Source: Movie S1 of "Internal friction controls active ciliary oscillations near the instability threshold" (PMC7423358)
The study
The authors purify axonemes (the microtubule-dynein core of the cilium, without membrane or cell body) from wild-type Chlamydomonas reinhardtii (strain CC1690), reactivate them with ATP, and measure the filament's shape and the surrounding flow at the same time, to compare external fluid drag with forces inside the filament.

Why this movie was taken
It is the example raw recording for the shape and flow measurements. One axoneme, about 11 µm long, is clamped at one end to a coated glass coverslip in 60 µM ATP; motility is regained from 45 µM upwards. The thin dark line is the axoneme; the black dots are 200 nm polystyrene tracer beads added to follow the fluid, although some beads may be stuck to the glass. There is no fluorescence: this is high-speed phase contrast with a 60× objective, in a single panel. The printed clock runs from 0 to 1000 ms over 401 frames, about 2.5 ms apart. Scale bar 5 µm.

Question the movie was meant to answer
How does the clamped axoneme change shape and position over time, and how do the tracer beads around it move?

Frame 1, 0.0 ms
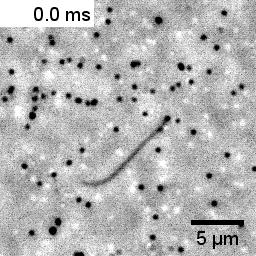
The subject is a cilium reduced to its engine: an axoneme of nine doublet microtubules around a central pair, with no membrane or cell body. Dyneins anchored on each doublet hydrolyse ATP and push against the neighbouring doublet; nexin links and the basal region, where retained, resist that sliding and turn it into bending. In reactivated Chlamydomonas axonemes, alternating dynein activity on opposite sides is thought to send bends from base to tip. At 60 µM, ATP is only modestly above the 45 µM needed for motility, so dynein cycling, and hence beating, should be slower than at saturating ATP. At this scale inertia is negligible, so the fluid resists each movement by viscous drag. The beads can report that flow, letting drag be compared with elastic and other forces inside the filament.

Here the axoneme is already bent: it is almost straight over most of its length, then curves through its last few micrometres toward a faint free-looking end. The opposite end has a bead against it and another beside the shaft, and is possibly the clamp, but one frame cannot establish that. Nor can it separate an active bend from the static curvature these axonemes are known to carry, or drifting beads from stuck ones.

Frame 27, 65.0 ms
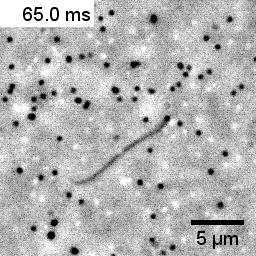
The axoneme is actively beating, and in 65 ms it completes slightly more than one full cycle, so its period is just over 60 ms (roughly 16 Hz). The beaded end stays put and is the clamp. By 22.5 ms a sharp bend has formed beside it, swinging the straighter outer shaft around. The bend then travels outward, folding the axoneme into a U by 32.5-42.5 ms and nearing the free tip by 55 ms, at roughly 0.15-0.2 µm per ms. As it runs out at 65 ms, the clamped region is already curving again. This direction suggests that the clamped end is basal.

A much weaker opposite bend runs ahead of it. Probably dyneins on opposing sides take turns dominating, and static curvature adds to one bend and offsets the other.

The stroke already moves fluid. A bead beyond the resting tip rises about 2.4 µm with the upswing by 20 ms and stays there without the shaft overlapping it. A second is carried about 2 µm round toward the clamp side between 15 and 40 ms, overlapped by the tip on the way, so contact may add. Both exceed the half micrometre or so that Brownian motion gives free beads in one cycle, while several other beads hold position and are probably stuck.

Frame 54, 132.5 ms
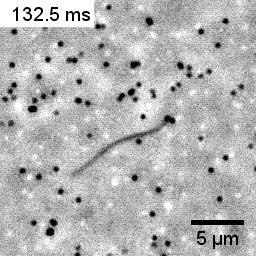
The axoneme repeats its bending cycle with much the same shapes and timing, showing a self-sustained oscillation whose rhythm needs no cell body. By 75 ms a bend is growing beside the clamp; it sharpens by 87.5 ms, folds the shaft into a U at 100-110 ms and nears the tip by 120 ms. At 132.5 ms the shaft is slightly further into the cycle than at 65 ms, so the period is still close to 60 ms. The tip moves fastest, about 0.5 µm per ms, as the growing basal bend swings the outer shaft around.

This beat also reveals fluid entrainment. A large bead near the tip's path travels almost 2 µm between 75 and 100 ms as the tip sweeps toward and past it, then partly reverses as the tip withdraws. Another, beside the proximal shaft, follows its return by about 1.7 µm between 110 and 132.5 ms, though direct contact may contribute. Both moves exceed expected Brownian steps, and stuck beads stay still.

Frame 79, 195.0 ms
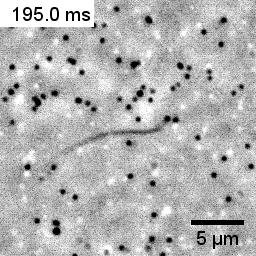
The axoneme runs a third, closely matched cycle, so dynein sliding keeps renewing the oscillation on the ATP in solution. A basal bend forms by 142.5 ms, is tight by 152.5 ms as the tip sweeps at about 0.5 µm per ms, makes a U at 165 ms and runs out near the tip by 185 ms. At 195 ms the shaft is a few milliseconds beyond its 132.5 ms phase, suggesting a period just under 60 ms.

Nearby fluid follows the stroke with different outcomes. The bead beside the proximal shaft moves about 1 µm with the passing bend, then partly returns, while the axoneme crosses it in both directions. They are therefore probably at different depths, which favours viscous entrainment over the contact suggested earlier. Farther out, a faint bead is probably carried about 2 µm by the upswing and left behind. A non-reciprocal wave can leave such net displacement, though diffusion also contributes. Another bead stays fixed as the shaft passes, so it is probably stuck to the glass.

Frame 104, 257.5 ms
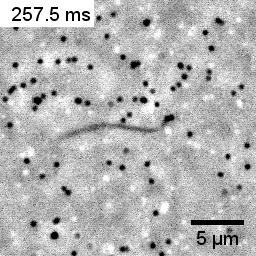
The axoneme completes a fourth cycle with nearly unchanged timing: the basal bend sharpens by 205 ms, forms a U at 215-225 ms, nears the tip by 237.5 ms and has run out by 247.5 ms. At 257.5 ms its phase is again slightly beyond that at 195 ms. Probably dynein activity and the filament's elastic and viscous resistance have settled into a stable oscillation.

The travelling bend now reveals its flow on both sides. Two beads inside the U follow it by about 1.5-2 µm, then partly reverse as the shaft swings back, as expected of fluid without appreciable inertia. A bead just outside the bend is carried about 3 µm and returns less than 1 µm, ending well beyond likely diffusion. The shaft crosses it in projection between 225 and 237.5 ms, suggesting different depths, although brief contact cannot be excluded. Several beads farther out hardly move, consistent with sticking to the glass.

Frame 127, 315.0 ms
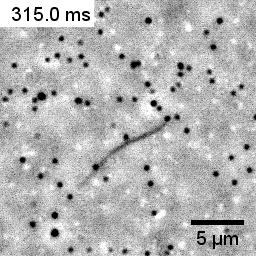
The axoneme makes a fifth near-identical beat, and its period is now bracketed from both sides. After 57.5 ms it has not quite reached its starting phase, whereas earlier 62.5 ms intervals slightly overshot it, so the dynein-driven cycle takes about 60 ms. Activity is unevenly expressed as motion. The basal bend grows as the tip sweeps about 5 µm between 257.5 and 267.5 ms, folds the shaft into a U by 277.5-285 ms, then runs out by 305 ms while the tip moves more slowly.

Fluid inside the U carries a pair of beads about 2.5 µm with the bend; at least one comes back less than 1 µm as the shaft unfolds, leaving a net shift. Two beads outside the bend are probably also dragged along and partly returned, and the shaft overlaps them in projection, so contact remains possible. At the clamp, one bead drifts almost 1 µm off while the other stays, so only the latter seems anchored there.

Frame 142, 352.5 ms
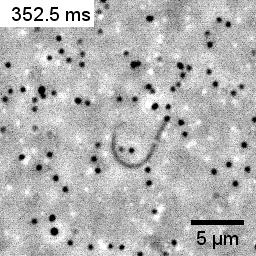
The axoneme enters a sixth beat, a few milliseconds later than a strict 60 ms rhythm would give, with bend growth beside the clamp again converting dynein-driven sliding into the fastest movement. A bend there turns nearly the whole outer shaft as a lever, so the tip sweeps at about 0.5 µm per ms or more through 335 ms. The tip then slows to roughly 0.35 µm per ms as the U closes at 340-345 ms and the stroke turns around, while the bend moves outward to make a distal hook by 352.5 ms. The proximal shaft has nearly straightened, perhaps with a slight opposite curve, suggesting dynein dominance is shifting there.

A bead near mid-shaft rises about 1 µm with the upswing, then reverses and follows the bend for more than 2 µm. A fainter neighbour passes from outside to inside the U, so it probably lies at another depth. Beads near the starting tip path are drawn about 1 µm, then left behind. Two beads overlapped by the outer shaft stay fixed, probably stuck to the glass.

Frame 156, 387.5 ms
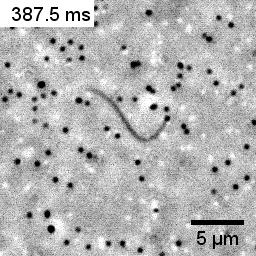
The axoneme completes the changeover between its sixth and seventh beats, and the hint of opposite curvature seen at 352.5 ms becomes a true travelling reverse bend. The hook unwinds through the tip by 365-370 ms, leaving the shaft almost straight and the tip nearly stalled, at about 0.1 µm per ms. By 370 ms a new bend is already starting at the clamp. The weaker reverse bend lies mid-shaft at 375 ms and farther out by 382.5 ms, so both bends run from base to tip. Probably the opposing dynein set wins briefly before dominance switches back. As the basal bend sharpens, the tip accelerates to about 0.5 µm per ms.

The pair of beads inside the U is crossed by the shaft around 365-375 ms, follows its upswing and ends about 2 µm away, without being swept along fully. Another bead is carried about 3.5 µm; the tip overlaps it at 375 ms, so contact may add to drag.

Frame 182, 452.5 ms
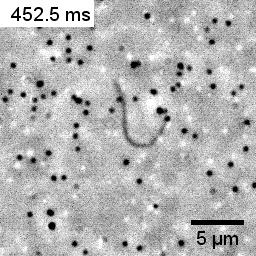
The axoneme completes its seventh beat and launches an eighth, still on a cycle of about 60 ms: its pose at 387.5 ms falls between those at 442.5 and 452.5 ms. The bend makes a U by 397.5 ms, reaches the outer shaft by 410 ms and is a weak curve at the tip by 420 ms. The shaft then nearly straightens and the tip slows to roughly 0.15 µm per ms by 430 ms, probably as dynein dominance switches. A new basal bend restores lever motion, speeding the tip to about 0.5 µm per ms. The weaker reverse bend again precedes it, so that alternation belongs to the regular cycle.

The two half-strokes move fluid in opposing directions. One bead ahead of the bend is pushed about 3.5 µm by 420 ms, close enough to the shaft for contact. After the tip meets it and its neighbours, the upswing leaves beads strung out along its path, though individual identities are uncertain. Beads the shaft overlaps without moving remain probably stuck.

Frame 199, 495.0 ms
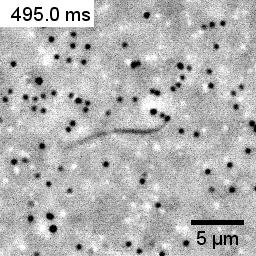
The axoneme finishes its eighth beat and starts a ninth, with the slowest movement again at the handover between bends. Its principal bend leaves the U at 452.5-467.5 ms, becomes a distal hook by 475 ms and is nearly spent by 480 ms, while the tip slows from 0.4-0.5 to about 0.2 µm per ms. By 487.5 ms the weak reverse bend arches the proximal half. At 495 ms it lies farther out while a new bend forms at the clamp and the tip regains speed, as expected if opposing dyneins alternate. The distal half looks faint, perhaps partly out of focus.

The bead ahead of the U shows drag and net transport together. It is pushed about 1.5 µm until the shaft overlaps it at 475-480 ms, then follows the upswing back, ending nearly 2 µm tipward; contact may contribute. A bead about 2 µm beyond shifts only about 0.5 µm and returns, consistent with viscous flow weakening with distance.

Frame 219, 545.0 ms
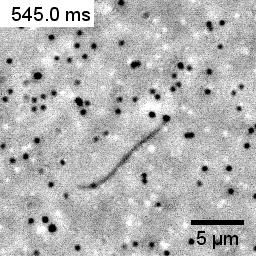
The axoneme carries its ninth beat almost to completion, and the tip makes two quick strokes with a slow turnaround between them. As the new basal bend turns the outer shaft, the tip sweeps up at about 0.5-0.6 µm per ms until 502.5 ms. It then slows to roughly half that as the U forms and the stroke reverses (512.5-527.5 ms). When the bend runs into the outer shaft, the tip swings back at about 0.4 µm per ms until 537.5 ms. By 545 ms only a weak tip bend remains, while the proximal shaft already curves slightly the other way, probably as dynein dominance switches there first.

Fluid is moved on both strokes. During the upswing a bead in the tip's path is swept about 3.5 µm round toward the clamp side by 515-520 ms and left there; the tip overlaps it, so contact may add. One bead outside the U is pushed about 2.3 µm ahead of the bend until the distal shaft overlaps it; drag or contact could do this. Two faint beads appear where the tip has just withdrawn and continue after it, probably entrained, though their origins are uncertain.

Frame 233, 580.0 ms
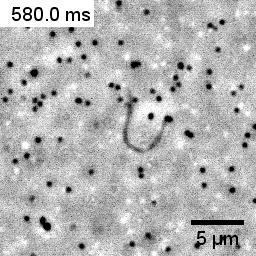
The axoneme finishes its ninth beat and launches a tenth on schedule: the U at 580 ms falls within the window a 60 ms period predicts. The handover is again slow, with the tip moving only about 0.1 µm per ms around 545 ms. By 557.5 ms a basal bend forms beside the clamp and the weak reverse bend lies farther out, nearing the tip by 575 ms, probably as opposing dyneins alternate. The outer shaft meanwhile swings like a lever, peaking near 0.55 µm per ms at 557.5-565 ms.

The upswing carries two beads along behind it by about 1-2 µm. Both stop by about 570 ms as the shaft moves on, so neither is attached to it, and viscous flow without inertia explains this well. Two beads from a cluster in the tip's path are swept 3-4 µm round toward the clamp side, perhaps partly by contact, while two neighbours stay, probably stuck. The faint pair from 545 ms blurs away, suggesting motion out of the focal plane by flow or diffusion.

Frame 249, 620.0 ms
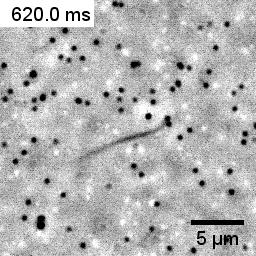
The axoneme completes its tenth beat and starts an eleventh, on the same roughly 60 ms cycle. The main bend moves outward at about 0.17 µm per ms, from a U at 580-592.5 ms to a distal hook by 600 ms and a weak tip curve by 607.5 ms. In one period a bend therefore covers nearly the whole 11 µm length, so a new one starts just as the old one leaves. The tip slows from about 0.35 µm per ms to a near stall of about 0.1 around the nearly straight pose at 612.5 ms. By 620 ms the base curves again and the faint tip trails with opposite curvature. Opposing dyneins probably contribute, but drag on the lagging tip would bend it the same way.

A bead overlapped by the distal shaft shifts almost 1 µm with its withdrawal, then stops once the shaft leaves. Beyond the clamp, two adjacent beads separate by about 1 µm; neighbours should feel similar flow, so diffusion probably dominates there.

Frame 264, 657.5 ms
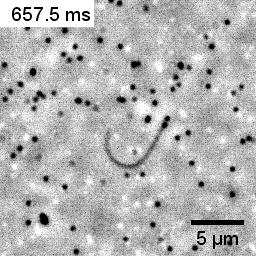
The axoneme carries its eleventh beat from basal bend to distal U, matching the phase expected from a 60 ms period. Sliding turned into bending near the clamp swings the outer shaft at about 0.5 µm per ms until 640 ms. The tip slows only to roughly 0.35 µm per ms at the turnaround (645-650 ms), and reverses at about 0.4 µm per ms as the bend advances outward. The distal reverse curve disappears as the upswing ends, which fits either dynein alternation or drag on a lagging tip.

Fluid ahead of the bend first follows the upswing: the nearer of two beads outside the U moves about 0.6 µm toward the shaft until 632.5 ms, then is pushed away by about 1.4 µm. Its neighbour, about 1 µm farther from the shaft, shifts only about 0.2 µm, so the flow probably weakens steeply with distance. Another bead follows the bend by more than 2 µm yet passes to its inside, so it probably lies at a different depth. In the tip's path, one bead arcs over with the stroke and ends about 1.5 µm toward the clamp side, while two neighbours stay fixed, probably stuck to the glass.

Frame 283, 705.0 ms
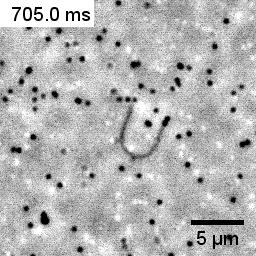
The axoneme finishes its eleventh beat and carries its twelfth to the U, about 60 ms after the matching turnaround. The old bend runs off the tip by 672.5 ms, leaving the shaft nearly straight. By 680 ms the axoneme is a shallow S: a new bend starts at the clamp while the weak reverse bend occupies the outer shaft, reaching the distal end by 690 ms. Probably one dynein set takes over basally before the opposing bend has left. Tip speed rises from about 0.3 to 0.5 µm per ms during the lever-like upswing, then falls as the U closes.

One bead outside the old U follows the upswing by about 1 µm, stops by 680-690 ms, then returns less than half, as expected of inertialess flow. In the tip's path, two of three aligned beads stay fixed, probably stuck. The third vanishes, and a faint bead appears about 2.3 µm along the stroke, possibly the same one, moved by drag or contact.

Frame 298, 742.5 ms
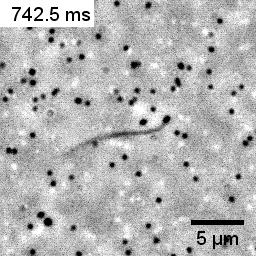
The axoneme finishes its twelfth beat and starts a thirteenth about 60 ms after the matching phase. As the bend runs outward from the U, the tip swings back at 0.3-0.4 µm per ms. It nearly stalls between 730 and 735 ms, at about 0.1 µm per ms, while the mid-shaft sideways moves over 1 µm. The slow handover is therefore not a pause of the whole filament: the proximal part, probably driven by the newly dominant dyneins, moves before the tip. By 742.5 ms a basal bend has formed, the weak reverse bend lies beyond it, and the tip is back above 0.5 µm per ms.

One bead overlapped by the outer shaft follows the bend about 2.5 µm, passing inside the U, then rises about 2 µm as the shaft crosses it again, so it is probably entrained at another depth. A bead outside is pushed about 1.2 µm, then carried back by the upswing, ending nearly 1 µm from its start; contact could contribute.

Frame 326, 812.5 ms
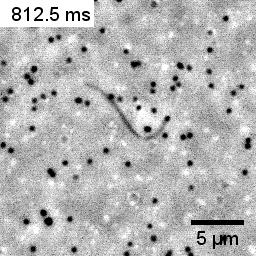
The axoneme completes its thirteenth beat and enters a fourteenth. Its principal bend forms a U at 765 ms, becomes a distal hook by 777.5 ms and is nearly spent by 790 ms. The pose at 800 ms is already slightly beyond that at 742.5 ms, so this cycle is a little shorter than 60 ms; small timing variation is expected from a self-sustained dynein oscillator.

The fluid's net motion now shows two directions. Along the outer flank of the bend, three neighbouring beads are pushed and then partly returned by the next upswing, the farthest out by about 2.4 and 2 µm. All three end 1.4-2.2 µm away, displaced tipward, and diffusion would not readily align them. Closer to the tip, the last upswing (790-812.5 ms) sweeps another bead about 3.7 µm across and back toward the clamp side; the shaft overlaps it, so contact may add. Together they suggest that the wave turns fluid around the tip rather than only pumping it tipward. A bead inside the U near the clamp shifts only about 0.7 µm, consistent with small shaft movement there. Another bead leaves the clamp by about 1.2 µm, so it was not the anchor.

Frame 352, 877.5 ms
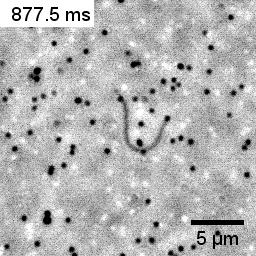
The axoneme finishes its fourteenth beat and folds into the U of its fifteenth. Its pose at 877.5 ms falls between those at 812.5 and 822.5 ms, nearer the latter, so the period is still just under 60 ms. The tip again nearly stalls (about 0.1 µm per ms, 845-850 ms) while the mid-shaft already rises, then sweeps at about 0.5 µm per ms as the basal bend grows.

Two beads inside the U are carried outward by the bend, return only partly, then are carried outward again. Compared with 822.5 ms, one ends about 1 µm tipward and the other about 0.9 µm deeper into the hollow of the bend, so net transport there is not simply tipward. Outside, two beads are pushed, then drawn up by the upswing, ending 2-3 µm tipward, one close to the other's starting place. The bead swept up by the previous stroke follows the distal shaft back down for about 7 µm until 840 ms, suggesting brief contact. It then mixes with neighbours, and no bead remains on the distal shaft by 867.5 ms, so it was probably not firmly bound.

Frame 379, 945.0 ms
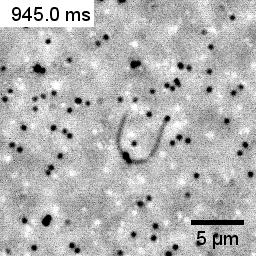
The axoneme finishes its fifteenth beat and folds into the U of its sixteenth. Its pose at 945 ms lies between those at 877.5 and 890 ms, so the dynein-driven period is still about 60 ms. As the old bend runs out, the tip swings back at roughly 0.45 µm per ms (890-897.5 ms). It slows to about half that or less into the nearly straight handover by 910 ms, then sweeps up at about 0.5 µm per ms as a new basal bend follows the weak reverse bend.

A bead outside the U shows how one cycle can transport fluid. The outgoing bend pushes it about 3 µm, with the distal shaft overlapping it so contact may add, and the upswing lifts it another 3 µm. It ends nearly 4 µm from its start, mostly tipward but also in the upswing direction. Two beads near the tip rise about 1.2 µm and, less certainly, 3.5 µm with the upswing, then almost stop once the shaft has passed, as expected without inertia. Beads inside the U also end farther out, while several crossed by the tip stay fixed, probably stuck to the glass.

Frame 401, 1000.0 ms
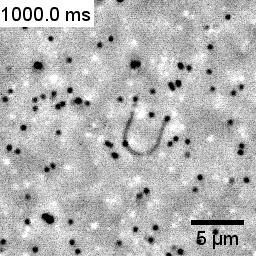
The axoneme completes its sixteenth beat and folds into the U of its seventeenth. At 1000 ms it is slightly short of its 945 ms phase, as a 60 ms period predicts after 55 ms. Sixteen cycles since the first U average about 60 ms, so the dynein oscillator has neither run down nor drifted detectably in 1 s. Tip speed falls from nearly 0.45 to about 0.15 µm per ms at the handover (962.5-965 ms), then recovers to about 0.5 by 972.5 ms as the basal bend turns the outer shaft.

A bead inside the U rises about 1 µm with the upswing and is carried back as far by the next bend, yet ends 0.8 µm tipward. The cluster just outside passes inside the bend, is drawn up behind the shaft, then stops, ending about 1-1.6 µm tipward. Near the tip, three beads rise about 2 µm with the upswing and stay there. Sideways flow thus largely reverses alongside the shaft but not at the tip, where the net motion follows the upswing; brief contact could add to the cluster's shift.

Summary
The axoneme is a self-sustained mechanical oscillator. Dyneins hydrolyse ATP and slide neighbouring doublet microtubules. Structural linkages and the clamp resist that sliding, turning it into bending, while viscous fluid resists every movement.

Already curved at 0 ms, the axoneme beats throughout the 1 s recording. It makes sixteen cycles between the first U (32.5-42.5 ms) and the last (1000 ms), averaging about 60 ms (16-17 Hz) with no detectable run-down. Wild-type axonemes of similar length beat near 68 Hz in 1 mM ATP (PMC4924999), so this rhythm fits slow dynein cycling at 60 µM. In each cycle a strong bend forms beside the clamp, swings the outer shaft like a lever at about 0.5-0.6 µm per ms, folds the shaft into a U (705 ms), then runs off the tip at roughly 0.15-0.2 µm per ms. The shaft then nearly straightens (315, 545 ms) and a weaker reverse bend follows, clearest at 375-382.5 and 680-690 ms. Averaged over time the shaft keeps a curvature of about 0.15 per µm in the direction of the strong bend. Probably opposing dynein sets alternate, with this static curvature strengthening one bend and weakening the other. The steady rhythm shows that neither membrane nor cell body is needed.

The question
The movie answers the shape question clearly: one end stays clamped while bends travel to the free tip, repeating every 60 ms or so (32.5-65 ms; 657.5-705 ms; last U at 1000 ms).

It answers the bead question in part. Many free beads within about 2 µm of the shaft move 1-4 µm with passing bends, partly reverse, and almost stop once the shaft has passed (0-20, 75-132.5, 557.5-570, 890-945 ms), as expected of fluid without inertia. Farther beads mostly show Brownian motion, about half a micrometre per cycle, and more than a dozen never move, so are probably stuck. Compared at the same phase one cycle apart, the tracked beads circulate: tipward along the outer side of the bend, around the tip with the upswing, and back toward the clamp on the hollow side. The net drift is roughly 1 µm per cycle beside the beat, about 0.3 µm a few micrometres away, and not detectable farther out. Brief contact, unknown depth and uncertain identities still limit this map. The frames show no forces, so comparing drag with internal forces needs the quantitative analysis.

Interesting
1. The tip nearly stalls, at about 0.1-0.2 µm per ms, once in every cycle while the mid-shaft already moves (730-735, 845-850 ms). A travelling bend implies such a lag; dynein dominance may switch proximally first, and drag may delay the tip. The lag is sure, its cause is not. Raising viscosity, shortening axonemes or using mutants lacking particular dyneins should separate these.

2. The beat leaves a net circulation, not only tipward pumping. Beads on the outer flank end 1-3 µm tipward (812.5, 945, 1000 ms), whereas beads meeting the tip's upswing are swept 2-4 µm back toward the clamp side (15-40, 500-520, 557.5-580, 790-812.5 ms). The non-reciprocal wave probably drives this even without a cell body. The pattern is fairly sure; how much comes from contact is not. Beads at known depths and an ATP-free control would test it.

3. The beat is regular but not perfectly so: single cycles last about 54-66 ms without a trend, and a long cycle ending near 340 ms is followed by a short one. Many dyneins probably average out their individual randomness, leaving small timing noise. Living Chlamydomonas flagella also show noisy interbeat intervals (PMC7616081). The variation appears at several places along the shaft, but frames 2.5 ms apart make its size uncertain. Measuring phase jitter in long recordings across ATP concentrations, and with fewer dyneins, would test this.

